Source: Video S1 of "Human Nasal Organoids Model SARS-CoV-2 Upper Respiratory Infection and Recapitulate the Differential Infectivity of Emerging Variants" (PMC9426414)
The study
The authors collect nasal epithelial cells from the inferior turbinate of healthy donors with a flocked swab, grow them in Matrigel as 3D organoids, and set up protocols to mature them, as 3D organoids or as flat monolayers, for use in SARS-CoV-2 infection work.

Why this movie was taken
It is part of the basic description of the 3D differentiated organoids, before the infection experiments. Undifferentiated organoids were kept for 4 days in a basal medium, a step meant to enlarge the central lumen, then for about 6 to 10 days in a proximal differentiation medium (PneumaCult-ALI with DAPT) meant to produce airway cell types (ciliated, goblet, club, basal). Single panel, transmitted light in grey, no fluorescent marker; inverted microscope, magnification 400x. No labels, clock or scale bar are visible in the two frames supplied. Frame interval, real duration, donor line and exact day are not given for this movie. 241 frames, of which about 102 are distinct, so some are repeats.

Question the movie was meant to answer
Is any movement visible in a 3D organoid after differentiation, and if so, where and of what kind?

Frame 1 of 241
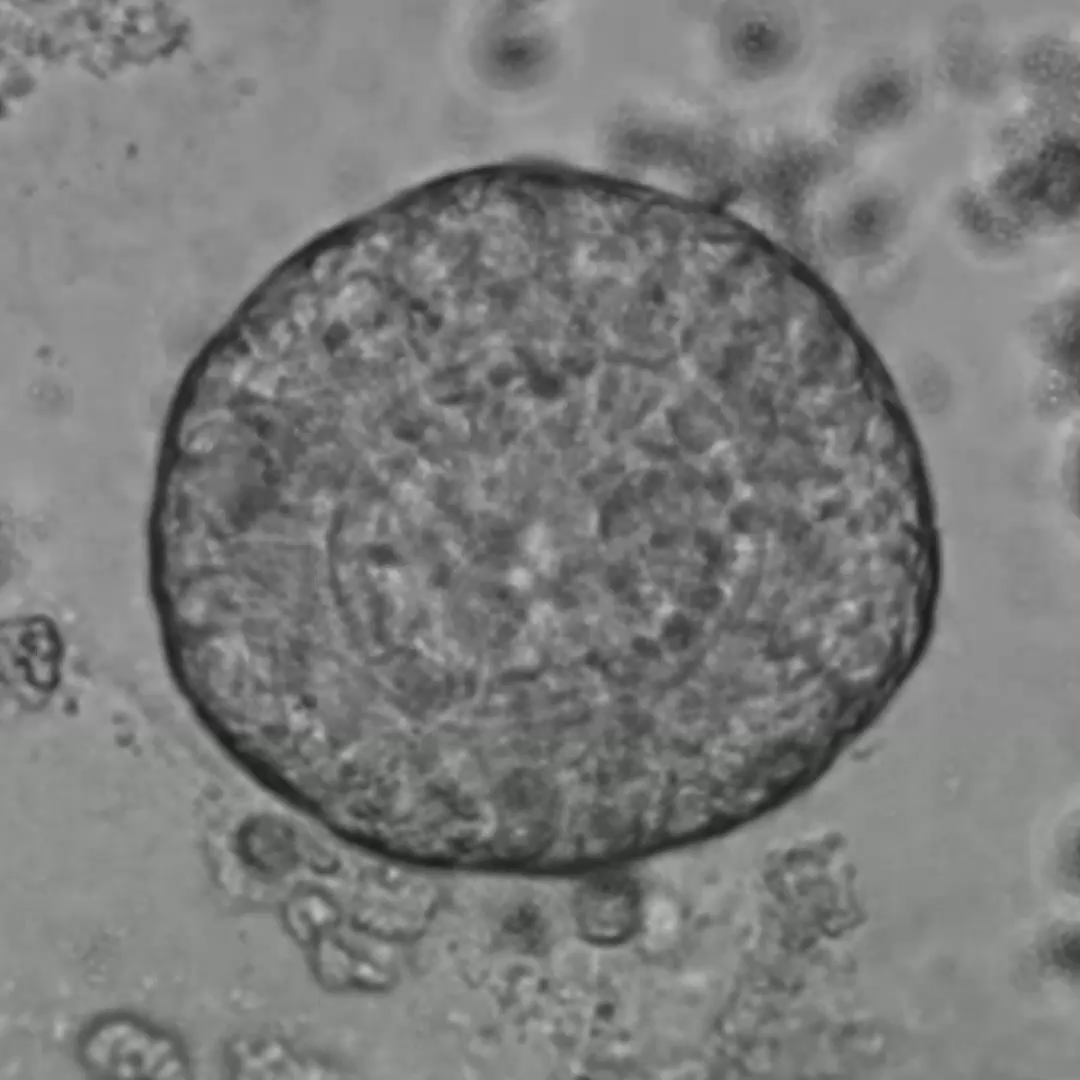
The nasal epithelium has closed into a hollow sphere, an arrangement that normally puts its basal side against the surrounding Matrigel and its apical side around an inner lumen. In airway epithelium generally, basal progenitors give rise to secretory and multiciliated cells, and blocking Notch with DAPT favours the multiciliated fate. Those cells carry many motile cilia apically, where dynein slides microtubule doublets to beat several times a second and push mucus along. In an apical-in organoid, the cilia would beat into a sealed cavity, so mucus and shed cells could only stir or circulate. The movie tests whether that machinery works, and whether any motion lies at the apical border, in the lumen or in the wall.

Here the organoid is intact, with a smooth, continuous outer edge. A broad, textured wall of cells surrounds a curved inner line, clearest along part of its arc, which is probably the apical border. The region inside is filled with dark grains and clumps, plausibly mucus and shed cells, although wall cells above and below the focal plane also overlap it in transmitted light. Individual cilia cannot be resolved and cell types cannot be assigned without markers. One still frame cannot show beating; cells and debris outside the organoid offer a reference for drift.

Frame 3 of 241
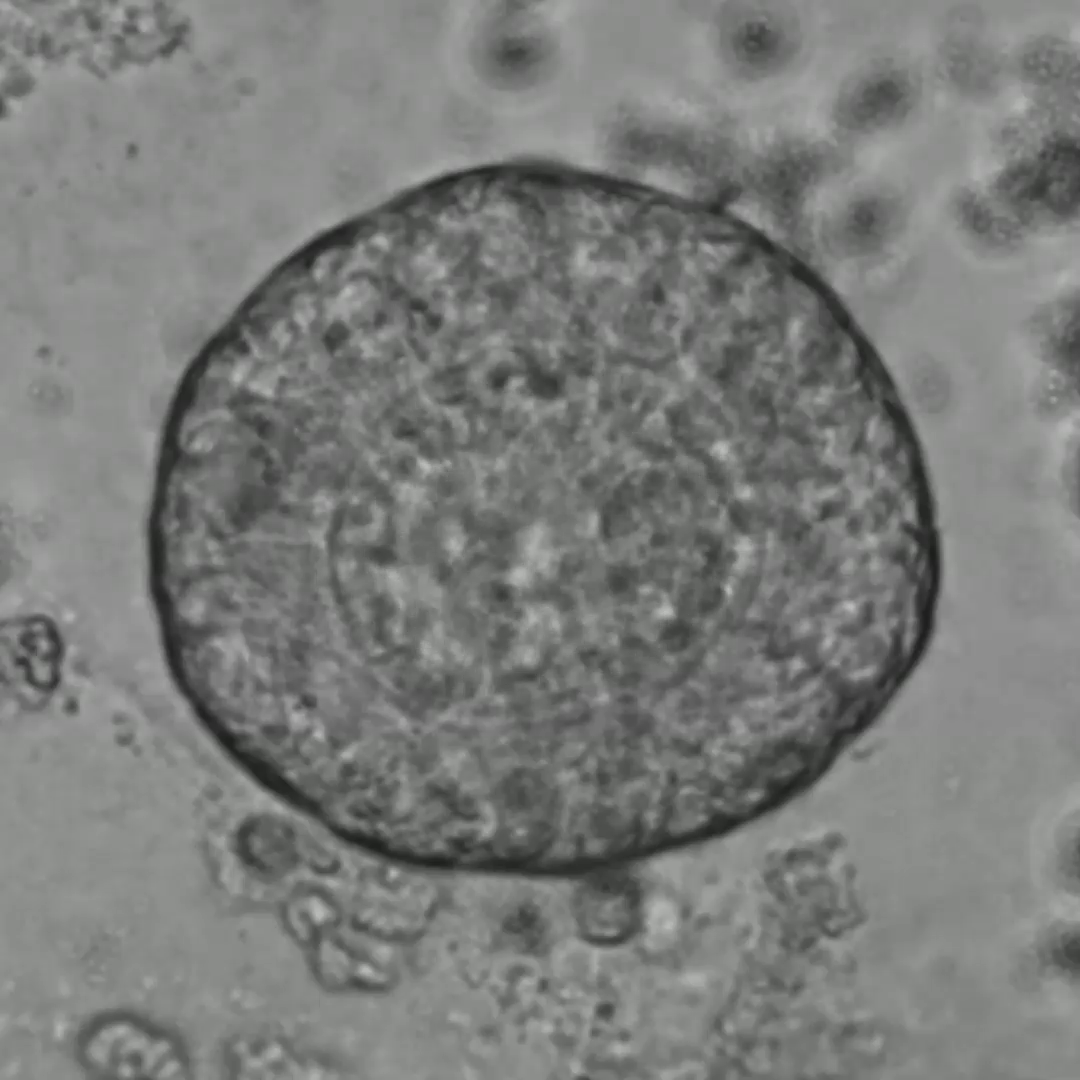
The contents of the lumen, or the apical surface that encloses them, are moving while the epithelium around them holds still. The change fills nearly the whole cavity and stops at its inner border, and it is about ten times stronger there than in the wall. Several clumps along the lower side have faded or rearranged, and a dim grain near the centre has darkened in place. The wall texture, the curved inner line, the outer edge and the cells outside all keep their positions, which argues against drift, rotation or contraction of the whole organoid.

The grains could be loose mucus or shed cells, or cells above and below focus whose apical surfaces are in motion; one change of image cannot separate these. Dark clumps at the upper margin stay nearly in place, so they may be attached to the wall or lie within it.

Beating apical cilia are the likeliest drive, though no cilium is resolved. With the frame interval unknown, passive jostling is not excluded, and two frames cannot show whether the contents circulate or only jiggle.

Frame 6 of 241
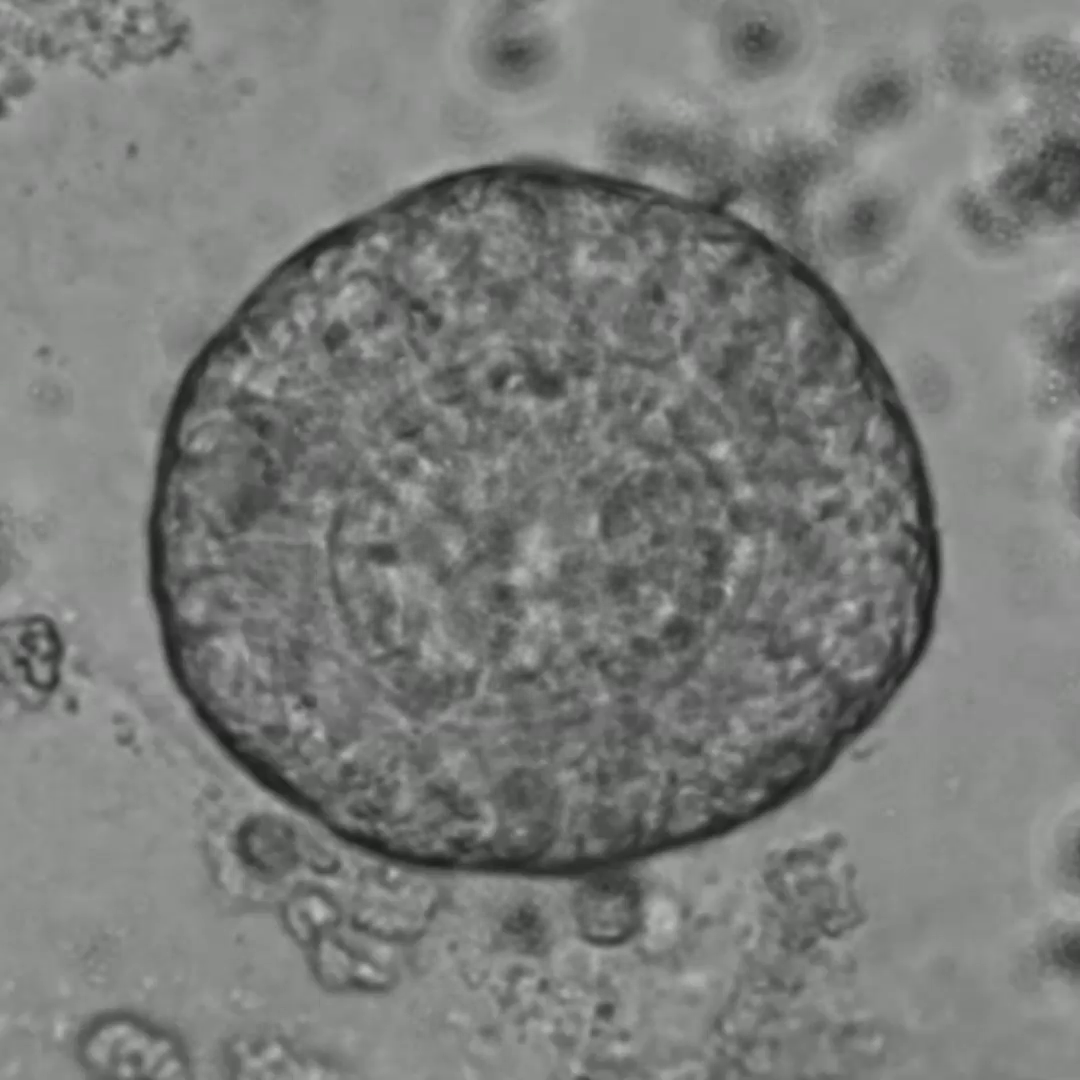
The organoid is still agitating its luminal contents over most of the cavity, unevenly and with no sign of bulk circulation over this step. The change is strongest just inside the best-defined arc of the inner border: a curled feature against that line has lost its shape, the dark grain below it now stands out as a compact body, and a bright patch farther into the lumen has dimmed. A second strong zone lies along the lower border. Meanwhile the dark grain near the centre, the rounded granular mass across the cavity and the clumps at the upper margin keep their sites, as do the wall and outer edge.

Strong change beside the apical border is what beating cilia would produce if they tugged at nearby mucus, and viscous or tethered mucus could probably hold the grains at their sites. Yet grains tumbling or moving through focus would look similar. Agitation in place therefore gains some support over circulation, but a repeated beat has not been shown.

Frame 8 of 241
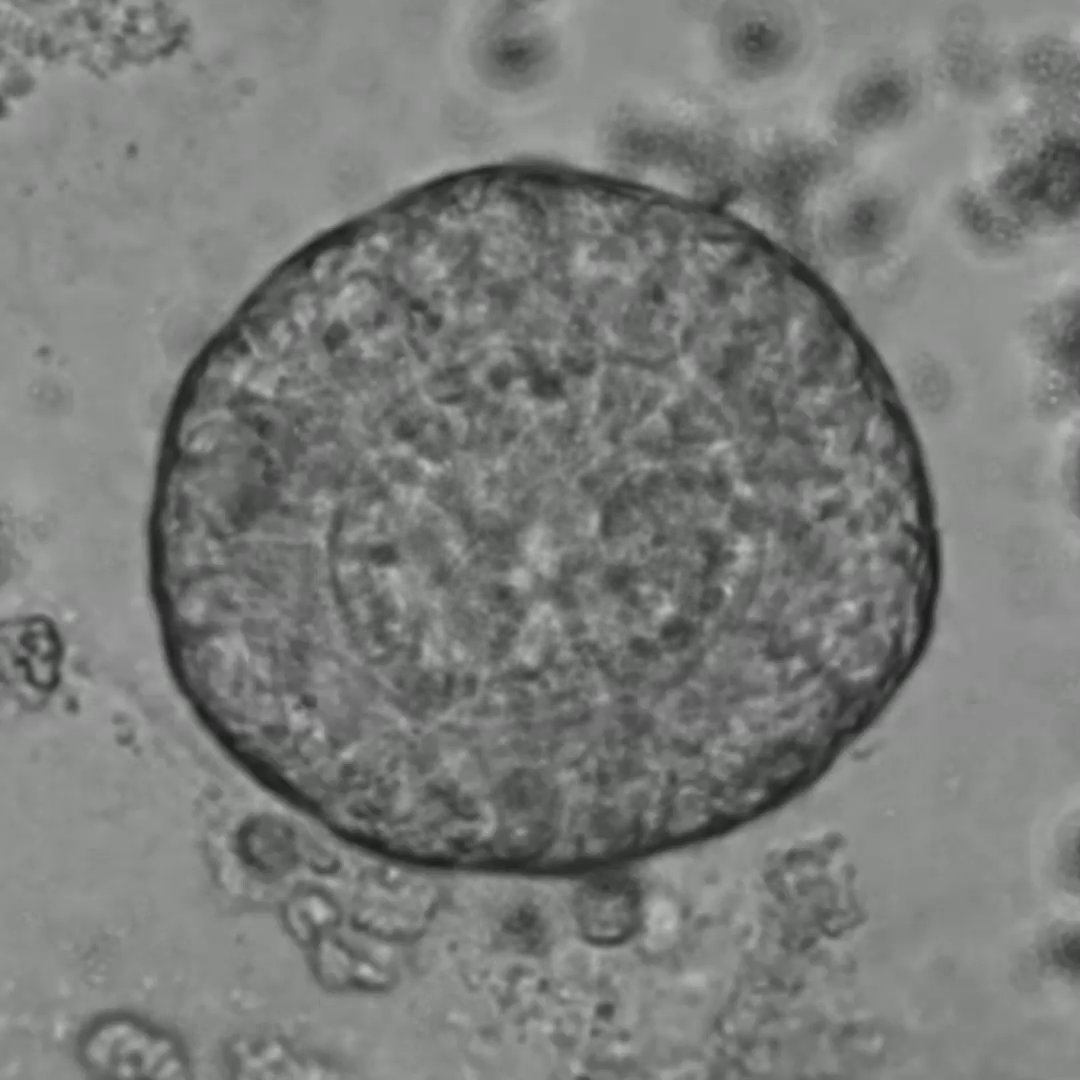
The luminal contents are still being worked in place right across the cavity, now most strongly around its rim, including the upper margin. There, the bright curl between two dark clumps has faded and a third clump beside them has become more compact, yet all three hold their positions. Along the lower border, a thin bright strand has faded and small dark grains now stand out nearby. The central grain, the dark body beside the clearest arc, the rounded granular mass and the wall stay put.

Material that changes form without travelling fits mucus or cells tethered to the apical surface and tugged by cilia beneath them, though this is inferred. The upper clumps lie inside the moving zone, so they are less likely to be simply embedded in a still wall, as suggested earlier. The changes are far larger than those in the still wall, so compression does not explain them. Circulation remains unsupported, and no beat rhythm can be read.

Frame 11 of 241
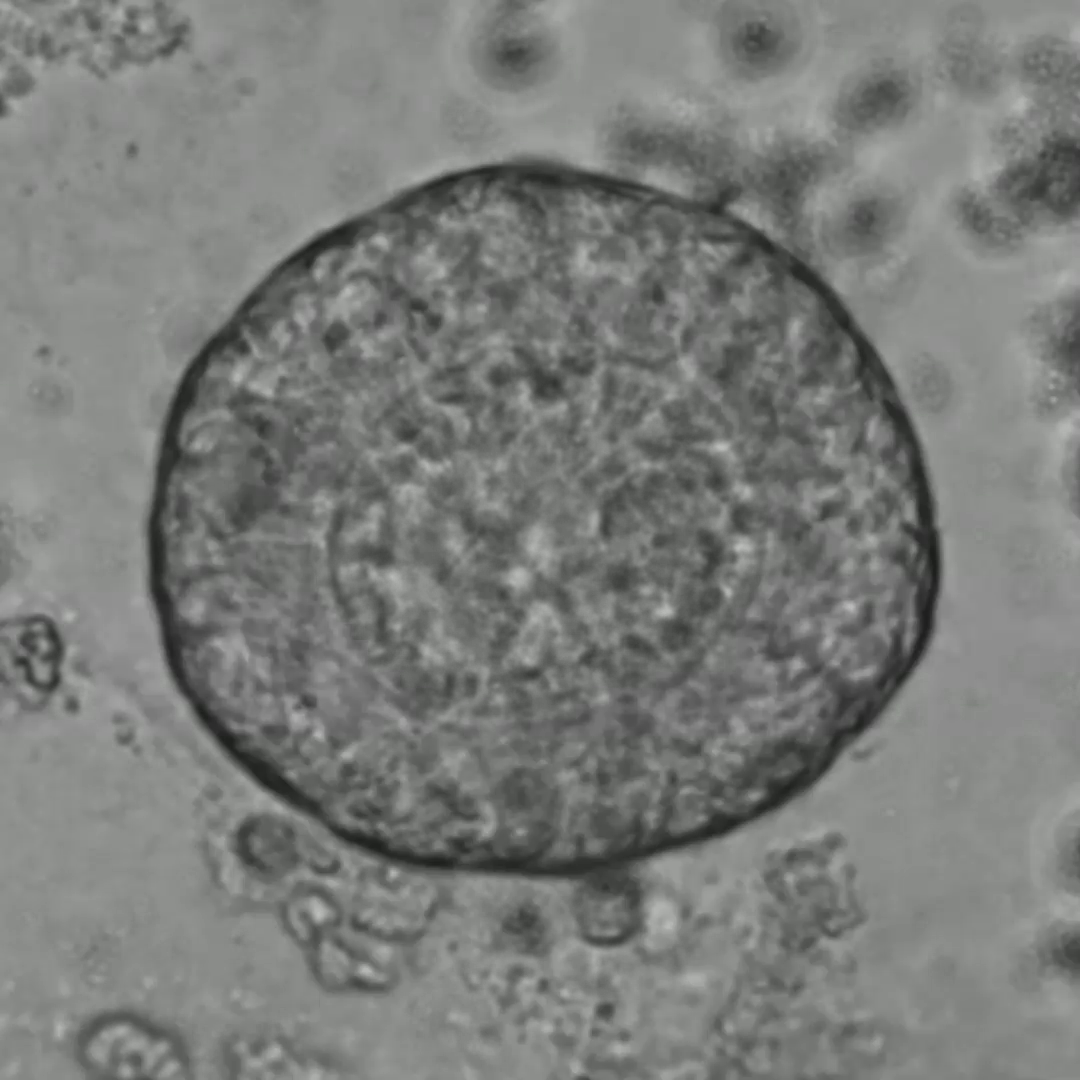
The luminal contents keep being agitated in place, and some of the changes noted earlier are now reversing. The dark body beside the clearest arc of the inner border, which had become compact, is paler and smeared toward that border. The third clump at the upper margin has flattened again, and its neighbour has lost contrast. Across the cavity, two dark clumps along the lower border have also softened, with at most a slight shift. The larger central grain, the bright spots near it, the wall and the outer edge hold position.

Changes that reverse at fixed sites fit material held near the apical surface and pushed back and forth, probably by cilia beneath it, better than material carried along. Slight focus changes of individual clumps or compression could soften them too, though the steady wall argues against a general focus shift. With an unknown frame interval, a fast beat could be undersampled, so these reversals give no frequency. Circulation still has no support.

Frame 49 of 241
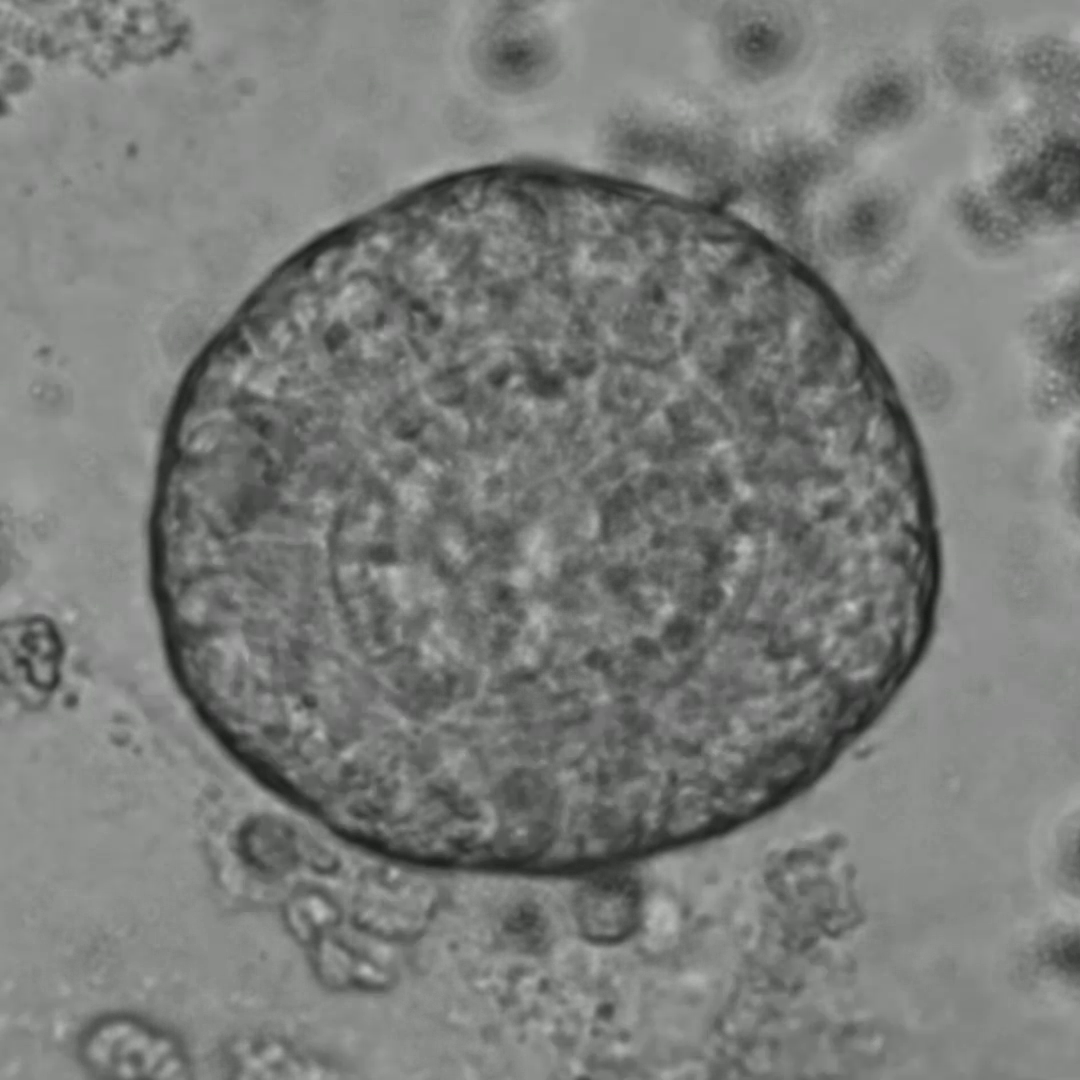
The organoid is still agitating its luminal contents in place, and after repeated rounds of motion they have not been carried around the cavity. The three upper-margin clumps, flattened or faint earlier, are distinct again at the same sites, and dark clumps along the lower border have sharpened without travelling. The rounded granular mass also briefly loses its edge and regains it, so it is less passive than earlier notes suggested. In the middle of the lumen, the triangular bright form below the central patch is indistinct here, but it has come and gone several times since frame 11, so this is one phase of the motion. The wall, inner arc and outer edge are unchanged.

Repeated return to fixed sites strengthens the case for tethered mucus or cells driven to and fro, probably by apical cilia. It weakens one-way flow and random drifting. Focus changes may contribute, and repeated frames with unknown timing prevent any beat frequency from being read.

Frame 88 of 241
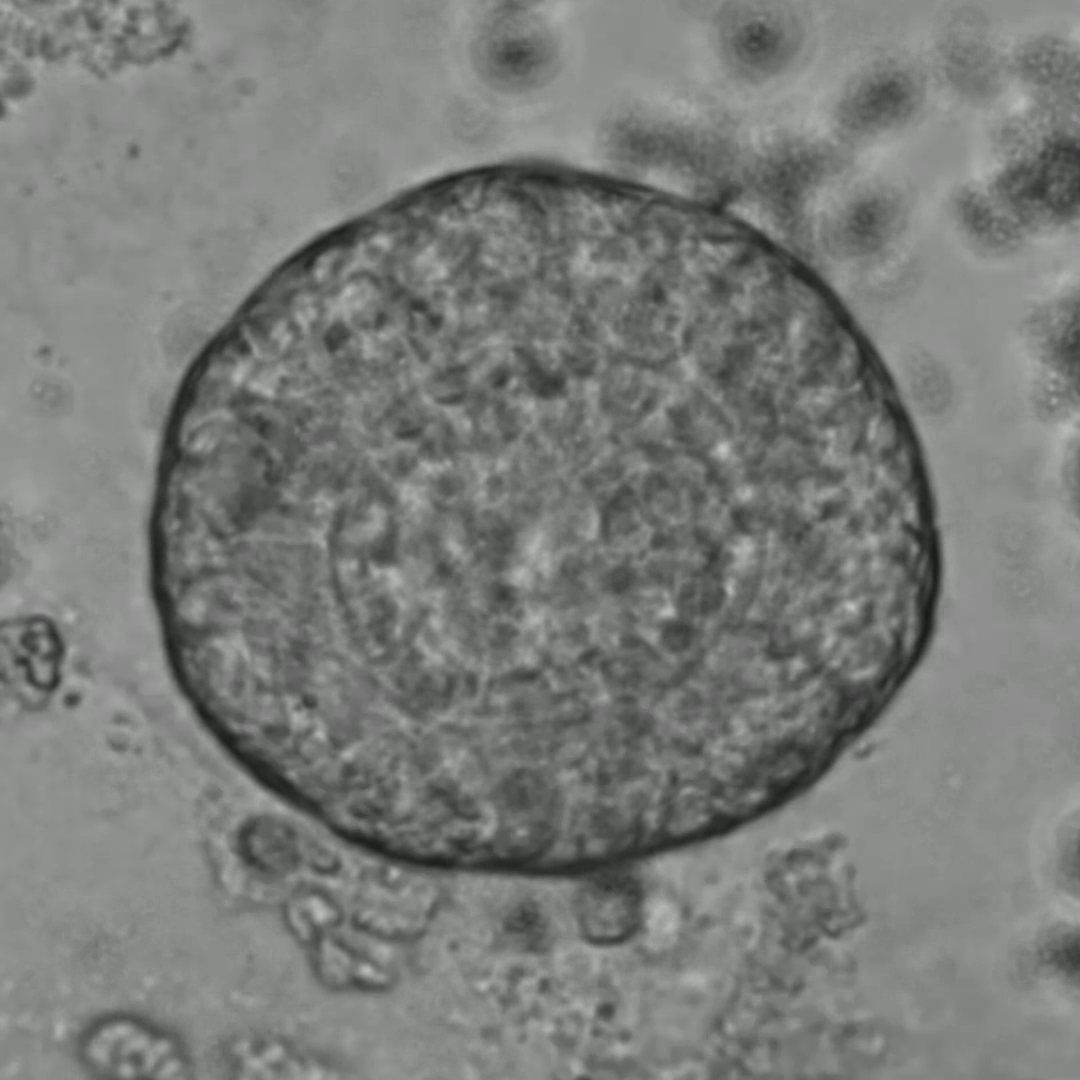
The organoid is still stirring its luminal contents without carrying them away: after many more rounds, the cavity is in much the same state. The three upper-margin clumps, the dark body beside the clearest arc and the broad bright central patch occupy the same sites. Small bodies along the lower border look softer, but they sharpen and fade within three or four distinct images, so this is not evidence of loss. A curled form has also reappeared against the clearest arc, near where one dissolved early on. The rounded granular mass has changed a little more lastingly: small round outlines now show inside what was a darker, more uniform body. The wall and outer edge remain still.

Such lasting positional order despite continual agitation suggests an elastic or viscous mucus mass, probably anchored to the epithelium, which yields to ciliary forcing and recoils. Drifting debris would have dispersed or mixed. The granular mass may be loosening or turning slowly, perhaps because it is less firmly held. Persistent motion fits sustained ciliary activity, but the cilia remain unresolved and their beat frequency unknown.

